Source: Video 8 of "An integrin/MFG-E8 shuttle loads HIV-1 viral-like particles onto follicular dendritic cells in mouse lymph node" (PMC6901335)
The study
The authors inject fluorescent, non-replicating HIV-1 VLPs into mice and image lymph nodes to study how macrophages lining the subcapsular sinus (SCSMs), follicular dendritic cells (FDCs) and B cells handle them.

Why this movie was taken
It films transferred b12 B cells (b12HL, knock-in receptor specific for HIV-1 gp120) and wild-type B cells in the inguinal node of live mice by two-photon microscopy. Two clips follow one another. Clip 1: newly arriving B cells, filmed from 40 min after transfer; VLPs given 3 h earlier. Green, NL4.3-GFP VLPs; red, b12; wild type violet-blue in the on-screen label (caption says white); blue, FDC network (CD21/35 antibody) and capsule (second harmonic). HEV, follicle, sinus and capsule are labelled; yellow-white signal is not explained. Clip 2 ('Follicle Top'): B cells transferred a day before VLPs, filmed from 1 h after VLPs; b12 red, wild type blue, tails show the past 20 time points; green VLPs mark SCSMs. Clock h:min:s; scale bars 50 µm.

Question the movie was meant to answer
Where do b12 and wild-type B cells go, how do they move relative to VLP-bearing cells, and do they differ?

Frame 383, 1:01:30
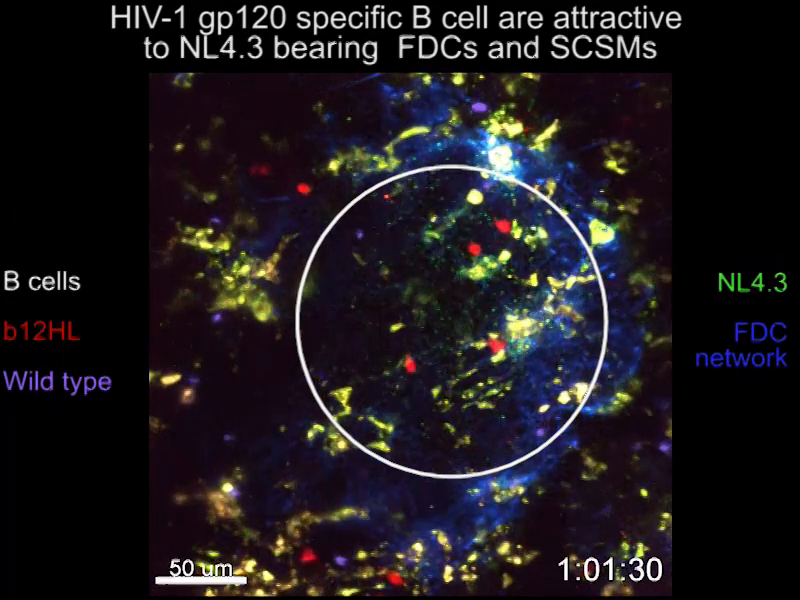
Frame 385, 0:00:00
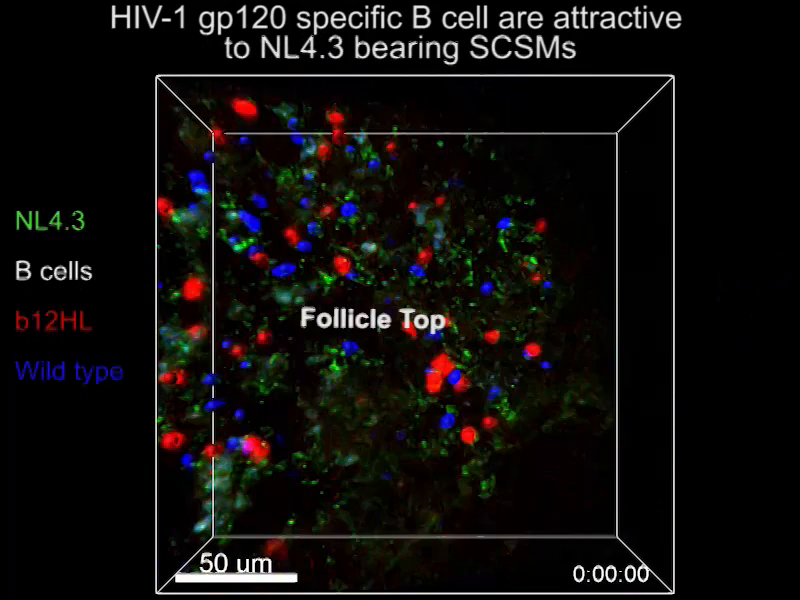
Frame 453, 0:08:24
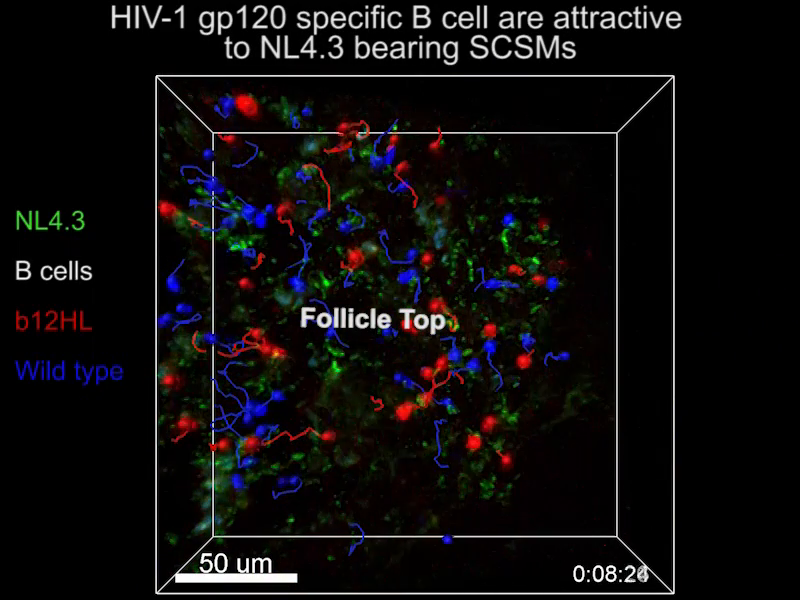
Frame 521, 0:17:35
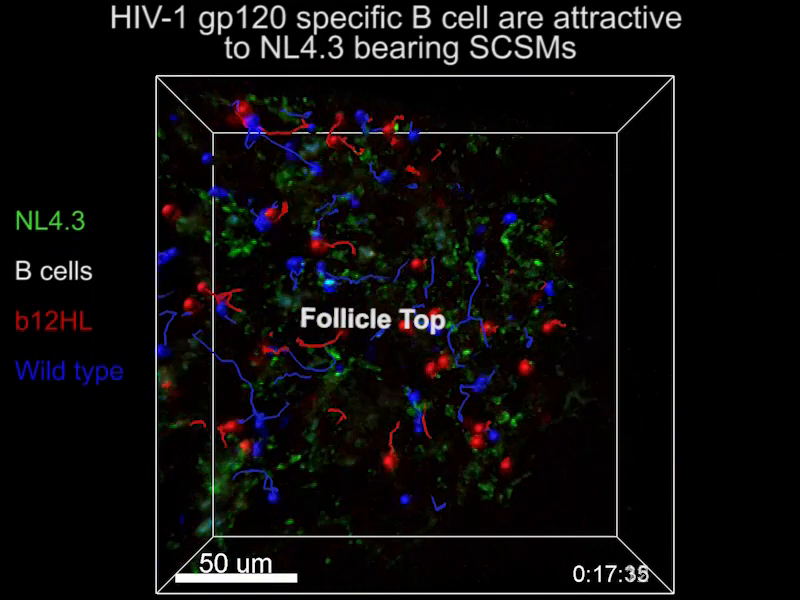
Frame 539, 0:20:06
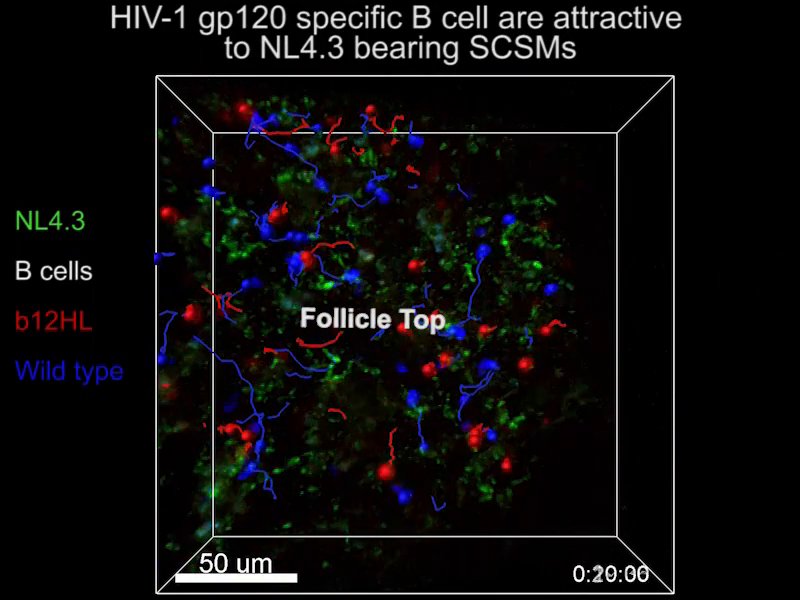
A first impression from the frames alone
Low b12 motility looks like a cell state rather than an effect of touching VLPs at that moment. At least two b12 signals keep nearly the same position for about 20 min, one of them with little bright VLP signal beside it. My earlier measurements gave typical 5-min displacements of 2.4 µm for b12 and 6.8 µm for wild type, yet b12 cells were no slower beside VLPs than away from them. Imaging began an hour after VLPs, so earlier receptor engagement could leave a lasting low-motility state. Soluble or dim gp120, antigen already internalised, or a baseline defect of knock-in or dye-labelled cells could look the same.

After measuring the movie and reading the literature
Slow HIV-specific B cells: movie cannot say why
HIV-specific B cells do park in this recording, but the one that looked almost free of virus particles has them over it in a second rendering of the same recording, and the film cannot tell whether contact, a lasting cell state or a baseline difference slows the cells.

The tests that would settle this question cannot be run here: no pre-VLP, Env-negative or dye-swapped b12 motility was found. The one I could run, whether slow b12 cells carry unusual amounts of VLP, came out against a clear contact effect. In Video 9, 5 of 8 slow b12 cells exceed the median of 400 fixed random sites (p=0.16), and they are no greener than wild-type cells (p=0.80); 11 of 13 wild-type tracks also exceed that median, as does a fast b12 cell.

What is seen: b12 cells park. 13 of 42 b12 tracks lasted over 8 min with a median 5-min displacement under 2.2 µm, including the right-edge cell (1.95 µm) and a lower cell (1.63 µm) over 20 min. Drift was about 2 µm at most. b12 cells were slower than wild type (1.7 v 2.4 µm/min, p=0.0016), but 5-min displacement differed less than first measured (3.9 v 5.7 µm, p=0.07) and net displacement did not differ. The paper's own tracks show lower speed and no significant difference in displacement.

One support for the 'cell state' claim fails. Video 9 part 1 is the same recording, rotated 180 degrees: red and blue patterns match at five clock-matched times and not in other orientations. There the supposedly VLP-poor cell, boxed by the authors, has green on it, bright in the last third. Video 8 shows bright green over 0.3% of b12 area against 4.1% in Video 9; wild-type cells lose it too (0.7 v 4.5%). Absence of VLP in Video 8 is thus unreliable. Still, that cell's green is only at about the 70th percentile of fixed sites over the time measured, so contact is not proven either.

The other support is a null. Near and away medians are 2.2 and 4.9 µm, p=0.46, with the same slope in wild type. It neither shows nor excludes dependence.

What survives: 3 of 8 slow b12 cells have below-median green, and one leaves a VLP patch and rests about a cell diameter away for about 15 min. Lingering after engagement is possible but rests on very few projected cells.

Contact, signalling and cause are untested. The source paper proposes that engagement and antigen acquisition slowed these cells. The group's 2015 work saw b12 cells slow during gp120 extraction, then speed up. I favour engagement-linked slowing at about 50%, with a baseline difference at 25% and a lasting state at 20%. Videos 8 and 9 are one recording, so there is no independent repeat.

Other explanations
1. Lasting low-motility state after earlier engagement, about 20%. FOR: 3 of 8 slow b12 cells have below-median green; one unboxed cell leaves a VLP patch at about 3 min, then rests about a cell diameter away for about 15 min; no speed-VLP relation detected. AGAINST: few cells, 2D, one headline example lost; earlier b12 work shows speeding up after extraction.
2. Baseline difference of knock-in or CMTMR/eFluor450-labelled cells, about 25%. FOR: slower without measurably more local VLP than wild type; no pre-VLP, Env-negative or dye-swap motility control found in passages read. AGAINST: b12HL and b12L mean velocities were similar in PMC4574315, though that is not a wild-type comparison.
3. Tracking bias (depth lost, slow cells tracked longer: 13.2 v 8.0 min). Contributes; the authors' own 3D tracks also show lower b12 speed, so not the whole cause (about 5%).
4. Stuck or dying cells: unlikely as a general account, since several change shape; not excluded per cell.

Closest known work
Nearest: PMC6901335 (source, opened): slower, less straight b12 cells and 20-min contacts in this experiment; slowing attributed to BCR engagement and antigen acquisition. Same phenomenon; contact-independence not tested.
PMC4574315 (opened, passages; Park 2015): soluble gp120, b12HL v WT. Near the follicle edge b12 moved slower, slowed while extracting gp120, sped up, re-engaged; calcium rose with engagement; mean velocities of both types rose over time. Same B-cell line and node type; antigen form and macrophages differ.
PMC5413946 (opened, passages): introduction cites antigen visits of minutes to tens of minutes; about later fate.
PMC6413714 (review, opened, passages): only reference entries for Carrasco and Batista 2007, Junt 2007, Okada 2005, which I did not read (an Okada id from memory failed).
Left as new: nothing biological is established; only that clip 2 and Video 9 part 1 are one recording, and that Video 8 under-displays VLP on b12 cells.

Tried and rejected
My first claim that parked b12 cells are shown to be holding VLPs: withdrawn, since slow b12 cells are no greener than fixed random sites (p=0.16) or wild-type cells (p=0.80); my earlier random null did not hold sites fixed. Ring-VLP v displacement in Video 8: same weak trend in both types. Green v displacement in Video 9: b12 rho 0.35, p=0.33; wild type 0.28, p=0.38; green fraction b12 v wild type p=0.49. First Video 9 crop was misplaced. Clip 1 as baseline: viewed, not tracked. Red bleed-through as source of green: unlikely, it is punctate and the unboxed red cell nearly lacks it. Video 8 shows less green inside cells for wild type too (0.7% v 4.5%), so the loss is not special to b12.

